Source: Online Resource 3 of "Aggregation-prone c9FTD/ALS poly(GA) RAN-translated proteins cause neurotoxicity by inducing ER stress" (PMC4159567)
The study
The authors express dipeptide-repeat proteins, of the kinds made from the expanded C9ORF72 repeat found in some patients with frontotemporal dementia or ALS, in cultured cells and mouse neurons. They examine where the proteins are found and whether they affect the cells.

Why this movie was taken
To follow one of these proteins over time in living cells. HEK293T cells in a 96-well plate were transfected with a plasmid encoding GFP fused to 50 glycine-alanine repeats, GFP-(GA)50, made from a synthetic sequence. Green is the GFP-tagged protein; there is no other marker, so cell outlines and nuclei are not labelled. Single panel. According to the methods, imaging was done 12 h after the vector was introduced, one image every 5 min for 5 h, on a BD Pathway 855 imager. The file has about 91 distinct frames, more than the roughly 61 this schedule predicts, so the time per frame is uncertain. No clock or scale bar is visible in the frames seen.

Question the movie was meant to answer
Does the distribution of GFP-(GA)50 in living cells change over time, and if so, how and how quickly?

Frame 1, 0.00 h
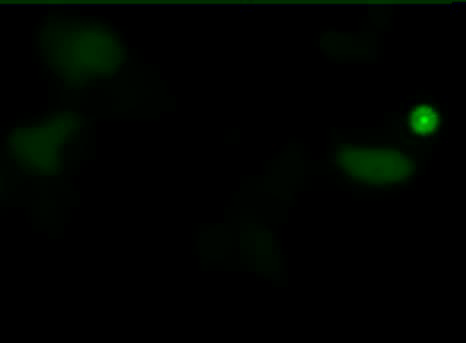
These HEK293T cells are translating a transfected plasmid into GFP-(GA)50, a fluorescent protein fused to fifty glycine-alanine repeats. Only cells that took up the plasmid are visible, and brightness reports how much fusion protein each holds and how densely it is packed. GFP alone normally stays soluble and diffuses through cytoplasm and nucleus. The uncharged GA chain is different: in other work, poly-GA assembles into β-sheet-rich fibrils, and p62- and ubiquitin-positive GA inclusions occur in C9ORF72 patients. The experiment asks whether the protein stays dispersed as it accumulates or condenses, and how fast.

About 12 h after transfection, most expressing cells still hold it in a dispersed form: two cells on one side of the field and a brighter, elongated one on the other glow smoothly, with no resolvable puncta, and several more are barely detectable. This spread probably reflects differences in plasmid dose and expression onset. Small oligomers would be invisible here, and nuclear and cytoplasmic pools cannot be separated.

Beside the elongated cell, one compact, round body is far brighter. It is probably protein already concentrated into an inclusion, although a rounded, dying cell could look similar; its central spot and rings may be a defocus effect. The cells may therefore be out of step, with the diffuse ones still before any visible aggregation.

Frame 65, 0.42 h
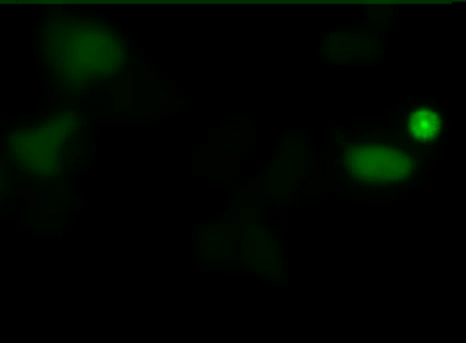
The cells hold GFP-(GA)50 in dispersed form, and no lasting puncta appear in any of them. Every diffuse cell looks brighter than at the start, but they brighten in step, each of the three stronger cells by about half, and the compact body's total signal rises by about 40% too. The display is evidently scaled to the body's brightest spot, so most of this climb cannot be read as synthesis. Measured against the compact body, the three stronger cells gain only about a tenth or less. Several barely detectable cells gain more, which fits cells still early in expression, with fluorophore maturation probably adding to it. If assembly is nucleation-limited, as for other amyloid-like proteins, all these cells may be in a lag phase while protein slowly builds up.

The elongated cell also draws in one end, leaving a faint thin process, which looks like ordinary edge retraction.

The compact body widens slightly while its brightest point stays fixed. Continued recruitment of protein into an inclusion would widen it, but focus drift could do the same, so growth is not established. It neither fragments nor disperses.

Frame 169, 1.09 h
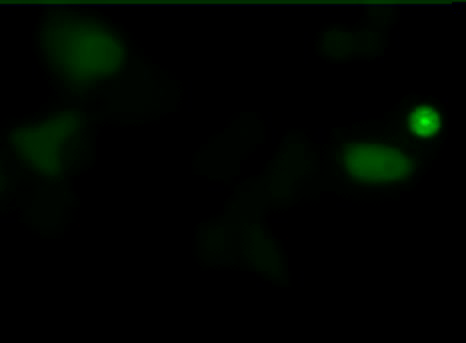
The system stays in its dispersed state. The apparent stall or dimming of the diffuse cells is not good evidence that GFP-(GA)50 synthesis has stopped: the compact body's total signal falls along with them, so a shared change of focus or display scale explains most of it. Measured against the body, the elongated cell holds level, the upper cell of the other pair holds or gains very slightly, and its angular neighbour declines by about a tenth. That cell may be spreading, or losing protein slightly faster than it makes it. None of these cells forms a lasting bright focus with clearing around it, so any lag before assembly continues.

The elongated cell's faint process fades from view, probably as its retraction finishes, and its protein remains smooth. One of the faint cells above it becomes brighter toward one end, which probably reflects cell movement or shape change.

The compact body persists as an intact, densely packed structure. Its width fluctuates without a trend, so it shows neither growth nor loss.

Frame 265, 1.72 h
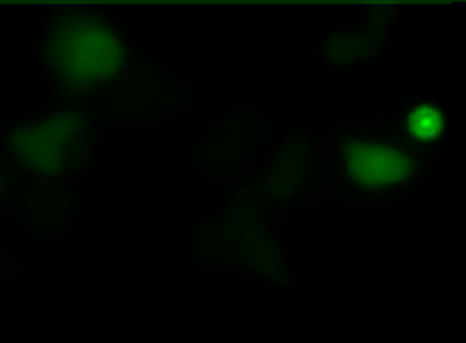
GFP-(GA)50 is still dispersed, and some cells are probably accumulating it. All cells brighten together, most clearly late in the interval, and the compact body's total signal rises by about a quarter with them, so much of the gain is a shared focus or display change. Beyond that common part, the upper cell of the pair gains by about a tenth and the faint cells gain more, which favours continued production and fluorophore maturation there. The elongated cell only keeps pace with the body, so net accumulation is not shown in it, and the angular cell lags a little.

The elongated cell becomes teardrop-shaped, drawing one end into a tapered corner, so it is still remodelling its edge and probably its adhesion. Its centre gains the most signal, but the gradient is broad, without a sharp focus or depletion around it; greater cell thickness or a nuclear pool would explain this better than condensation. If assembly needs a rare nucleation event, a rising concentration should make that event more likely, but none is visible yet.

The compact body stays intact and appears slightly wider. Added protein is possible, but its changing rings suggest defocus, so growth remains unproven.

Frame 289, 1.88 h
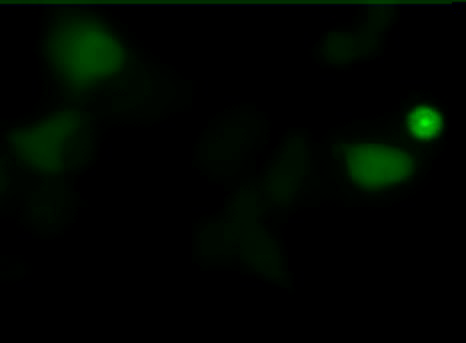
GFP-(GA)50 remains dispersed over this short interval, and no diffuse cell has visibly begun to condense it. The elongated cell's central brightness, which had been rising, falls slightly and evens out by the end, while the cell becomes a little fuller in outline. A growing inclusion should instead hold or sharpen its peak and drain the protein around it. The earlier central gain was therefore more likely cell thickness, focus or a reversible distribution of mobile protein than the start of assembly. The small loss of signal does not show net degradation, because spreading of the cell or a focus change could cause it.

A faint extension reappears at this cell's tapered corner, probably a thin protrusion or a retraction fibre, so its edge is still active and the cell shows no obvious sign of dying.

The compact body remains intact, with no sustained growth or loss. The other expressing cells hold roughly steady, so renewed accumulation is not evident here.

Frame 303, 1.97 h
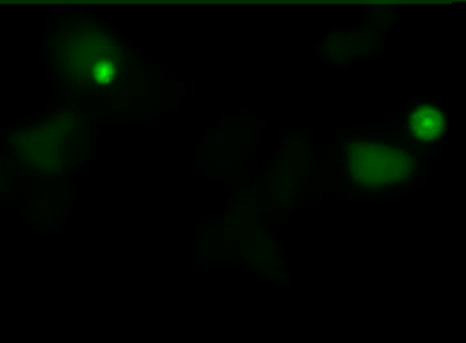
In the upper cell of the pair, GFP-(GA)50 begins to condense abruptly into a single compact inclusion. Until the last recorded image the cell is smooth, with no visible precursor; then one intense body appears near the edge of its diffuse pool while the surrounding signal drops. The whole field, including the older compact body, also looks about a fifth dimmer at this step, most likely because the display rescales to the new, brighter body. Allowing for that, this cell has lost roughly 30% of its dispersed protein while its angular neighbour and the elongated cell lost little or none, so its protein was probably recruited into the inclusion. A body merely drifting into focus would not explain that loss.

A long smooth phase followed by an abrupt start fits nucleation-limited assembly: once a seed forms, the accumulated chains probably add to it quickly. Most of the protein remains dispersed at this moment, so capture is caught in progress. The elongated cell is at least as bright yet stays smooth, so local brightness alone does not set the timing. Chance nucleation probably contributes.

The older compact body is also dense but wider than this new one, so the comparison does not settle whether it is an inclusion. Whether the new inclusion is cytoplasmic cannot be told without a nuclear marker.

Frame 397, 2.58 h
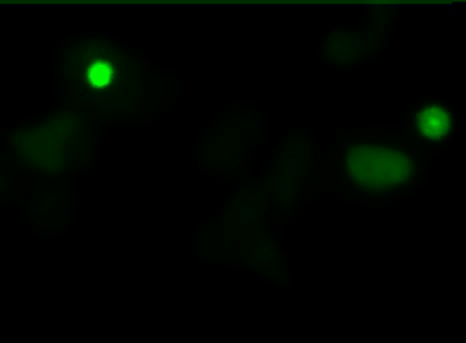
The new inclusion is draining its cell of dispersed GFP-(GA)50. Most of the transfer is fast: by the next recorded image, about six minutes on, the body is intensely bright and roughly 60% of the original pool is gone, then the remaining haze fades more slowly as the inclusion widens. Assembly that is quick while free chains are abundant and slows as they run out would behave this way. The inclusion's signal is probably clipped, so later gains show only as width.

The last protein to leave is a smooth, rounded patch against one side of the inclusion, which outlasts the rest of the pool and fades through the interval. It is possibly a nuclear pool leaving through nuclear pores, though without a nuclear marker it could equally be thicker cytoplasm.

The elongated and angular cells stay roughly steady, and several faint cells brighten by about a fifth to two fifths, so bleaching cannot explain the loss and production continues elsewhere. Capture must outpace new synthesis, and one dominant sink may keep free protein too scarce to seed a second visible inclusion; none appears. Some of the last haze may be glare from the inclusion.

The elongated cell rounds its corner but stays smooth, still unconverted. The older body keeps its rings as it shifts slightly, and a rounded, dying cell remains a possible identity for it.

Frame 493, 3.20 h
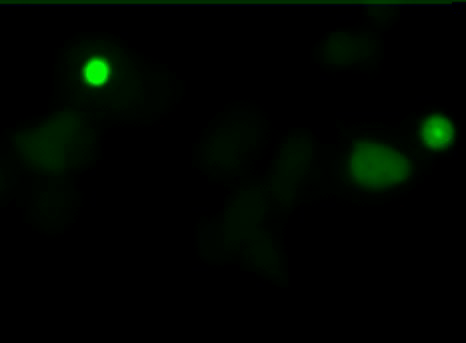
The converted cell keeps its GFP-(GA)50 in one inclusion, which neither breaks up nor gives protein back. The fast transfer is over: the body's width barely changes and only a faint haze remains. New chains are therefore probably captured about as fast as they are made, although clipped brightness would hide slow growth. The inclusion shifts slightly as a unit, probably carried by movement of the cell or its contents.

The elongated cell shortens and becomes fuller, drawing a blunt corner back out, yet its protein stays smooth. More than an hour after its neighbour converted, it still holds a large dispersed pool, which supports a chance-dependent lag, although cell-specific chaperone or clearance capacity could also delay assembly.

The older body moves relative to this cell, mostly early on, while staying intact. It has no visible surrounding haze, so a loosely attached, rounded cell is plausible, but an inclusion in a fully drained cell would look similar.

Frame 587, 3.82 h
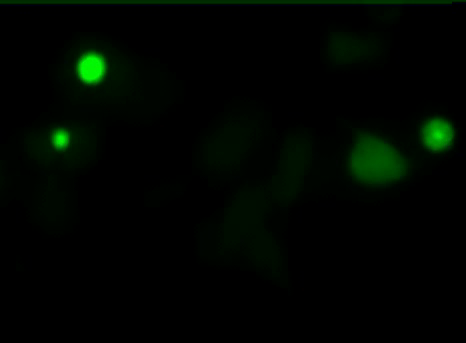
A second cell converts: beside the first converted cell, the angular cell gathers its GFP-(GA)50 into one compact inclusion. Its protein is still smooth at 3.50 h, and the body is present in the next recorded image, at about 3.6 h. The transfer is less abrupt than in the first cell: about a third of the dispersed signal is lost as the body appears, and only about half is gone by the end of the interval, while the body brightens and widens slightly. This inclusion is smaller and dimmer than the first, probably because this cell had less dispersed protein to supply it, and a lower concentration would also make capture slower.

A dim, rounded area against the cell's other side was there before conversion. It does not drain, so it is probably a separate faint cell rather than part of the pool.

The much brighter elongated cell still stays smooth while redrawing a corner into a point. A dimmer cell converting first strengthens the case that concentration alone does not set the timing; chance nucleation or differences in chaperone capacity could. Seeding from the adjacent converted cell is possible, but one neighbouring pair cannot show it.

The faint cells between the two groups continue to brighten, and a new one becomes just detectable from about 3.5 h, so cells are still entering or building up expression. The first inclusion persists and widens slightly, perhaps by capturing newly made chains, though focus could contribute. The older body shows no net change.

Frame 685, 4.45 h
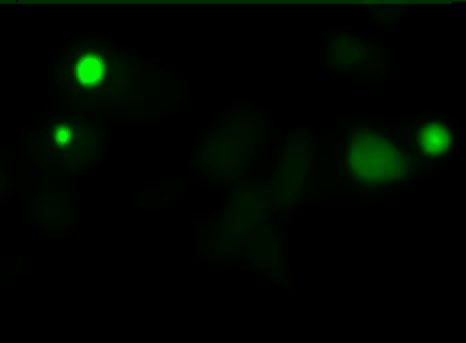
The second inclusion is still collecting GFP-(GA)50 from its cell, while the first stays a stable single body and no third cell converts. The dispersed signal on the free side of the second inclusion falls by roughly half again over this interval. The inclusion's width stays nearly level but its core keeps brightening, so capture continues as a slow phase. The small size probably reflects a limited supply of free chains. Each inclusion shifts slightly as a unit without shedding visible fragments.

The haze that remains beside the second inclusion is mostly the dim, rounded area noted earlier. It brightens while the converted cell's pool drains, as the other faint cells do, so it is probably a separate low-expressing cell touching this one.

The faint cells between the two groups also continue to gain signal without forming puncta, so production goes on at low levels. The elongated cell blunts its pointed corner but keeps its bright pool smooth, so its lag continues about 50 minutes after the second conversion. A faint cell above it draws its signal gradually toward one end. The patch is broad and dim, so contraction or rounding of the cell explains it better than condensation.

The older body becomes brighter at its centre and slightly narrower from about 4.1 h, as its mottled pattern smooths. Movement toward focus would do this without added protein, so its earlier structure was probably partly optical and its identity stays open.

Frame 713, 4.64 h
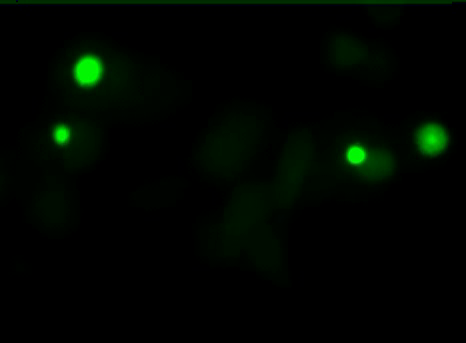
The elongated cell finally converts, condensing its GFP-(GA)50 into one intense inclusion. Its protein is smooth at 4.45 h; in the next recorded image, at about 4.53 h, the body is there and close to half of the dispersed signal is gone. The remaining haze then thins slightly while the inclusion's width holds, so fast capture again gives way to a slow phase. Neighbouring cells stay steady or brighten slightly, which argues for recruitment rather than bleaching or defocus.

This cell was the brightest of the three yet converted last, so timing probably depends on chance nucleation or cell-specific protein handling, not local brightness alone. It lies far from the other two converted cells, so seeding by them is unlikely.

The leftover signal is a smooth, rounded patch beside the inclusion, smaller than the former cell profile. A similar patch outlasted the rest of the pool in the first converted cell. It is probably a nuclear pool, draining more slowly through nuclear pores into a cytoplasmic inclusion, though without a nuclear marker this is a guess.

Both earlier inclusions persist with little change.

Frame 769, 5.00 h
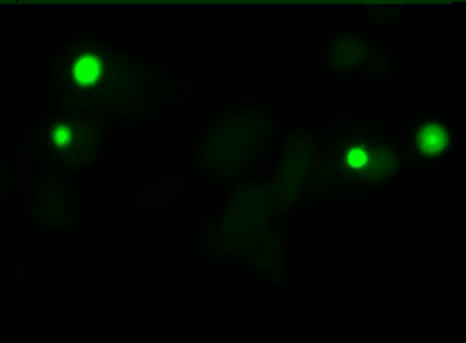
The last converted cell is in the slow phase of capture: its inclusion keeps drawing in GFP-(GA)50 from the remaining dispersed pool. The smooth, rounded patch beside it dims by about a tenth through the interval while the inclusion widens slightly. The faint unconverted cells meanwhile hold steady or brighten a little, so recruitment explains the loss better than bleaching. The patch fades while keeping roughly its shape, as a nuclear pool draining through nuclear pores would, but residual cytoplasmic protein remains possible.

From about 4.7 h, a tiny faint speck sits at the inclusion's edge and persists. It could be a small satellite aggregate or a fibril bundle projecting from the surface, and it is too small to resolve. It slightly qualifies the picture of a single, perfectly compact body, though the main inclusion still holds nearly all the visible aggregate.

The two earlier inclusions remain intact, and no further cell converts. The faint cells have continued to accumulate protein yet stay diffuse, perhaps because low concentration makes nucleation rarer; mutant huntingtin in yeast forms inclusions only above a threshold concentration (PMC8368079). The older body's identity is still unresolved.

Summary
HEK293T cells made GFP-(GA)50 that first stayed dispersed. Over the first 1.9 h all signals, including the compact body's, rose and fell together, evidently through display scaling and focus, so synthesis cannot be read from them directly. Beyond that common part, the first cell to convert and the faint cells gained. Three cells then each condensed protein into one compact inclusion, first seen at about 1.97 h, 3.6 h and 4.53 h. The body appeared between one recorded image and the next, as about a third to a half of that cell's dispersed signal was lost. The first cell lost most of its pool within two images. The second drained for nearly an hour, and the third kept about half its signal, so existing protein was probably recruited.

A long smooth phase followed by abrupt capture fits nucleation-limited assembly, as known for other amyloid-like proteins, but molecular structure is not visible here. The inclusions persisted without fragmentation or return of protein to the dispersed pool. From about 2 to 5 h several fainter cells roughly doubled or more in brightness, so production continued, yet they stayed diffuse. A ringed, compact body present from the start may be an earlier inclusion or a rounded cell.

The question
Yes: GFP-(GA)50 changes from dispersed to a single bright inclusion. The body forms within one recorded interval, about six minutes on the labelled clock, and slower depletion follows, with its pace differing between cells. The 1.88 and 1.97 h frames bracket the first conversion, 3.20 and 3.82 h the second, and 4.45 and 4.64 h the third.

The movie answers the question clearly for these three cells, but only partly in general. Few cells are followed. Only about 49 separate recorded images are present; at one per 5 min they would span about 4 h, so labelled times may be about a quarter too long. Early oligomers would be unresolved, bright inclusions are probably clipped, and there is no GFP-only control in this movie. It cannot show inclusion location, fibril structure or toxicity.

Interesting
1. Brightness did not predict conversion order: the dimmest of the three converted second and the brightest last. Chance nucleation or differing chaperone capacity could explain this; for polyglutamine in yeast, cells at the same concentration can be with or without amyloid (PMC10624427). The order is clear, its cause is not, and widefield brightness also depends on cell thickness. The first cell's total signal was comparable to the last's. Tests: time lags in hundreds of cells with calibrated expression, and perturb chaperones.

2. After the first and last conversions, a smooth, rounded patch beside the inclusion outlasted the rest of the pool. It may be a nuclear pool draining into a cytoplasmic inclusion. A longer poly-GA forms mainly cytosolic, occasionally nuclear, inclusions in HEK293 cells (PMC4159571). Confidence is low to moderate; residual cytoplasm would look similar. Tests: add a nuclear marker, and photobleach or photoactivate protein in the nucleus.

3. Each converted cell kept one dominant inclusion, with only a tiny speck beside the last. A first seed may deplete free chains before others nucleate, or small aggregates may merge or be transported together. Single dominance is clear at this resolution; the mechanism is a guess. Tests: faster confocal imaging, with and without microtubule disruption, and photobleaching to measure exchange.

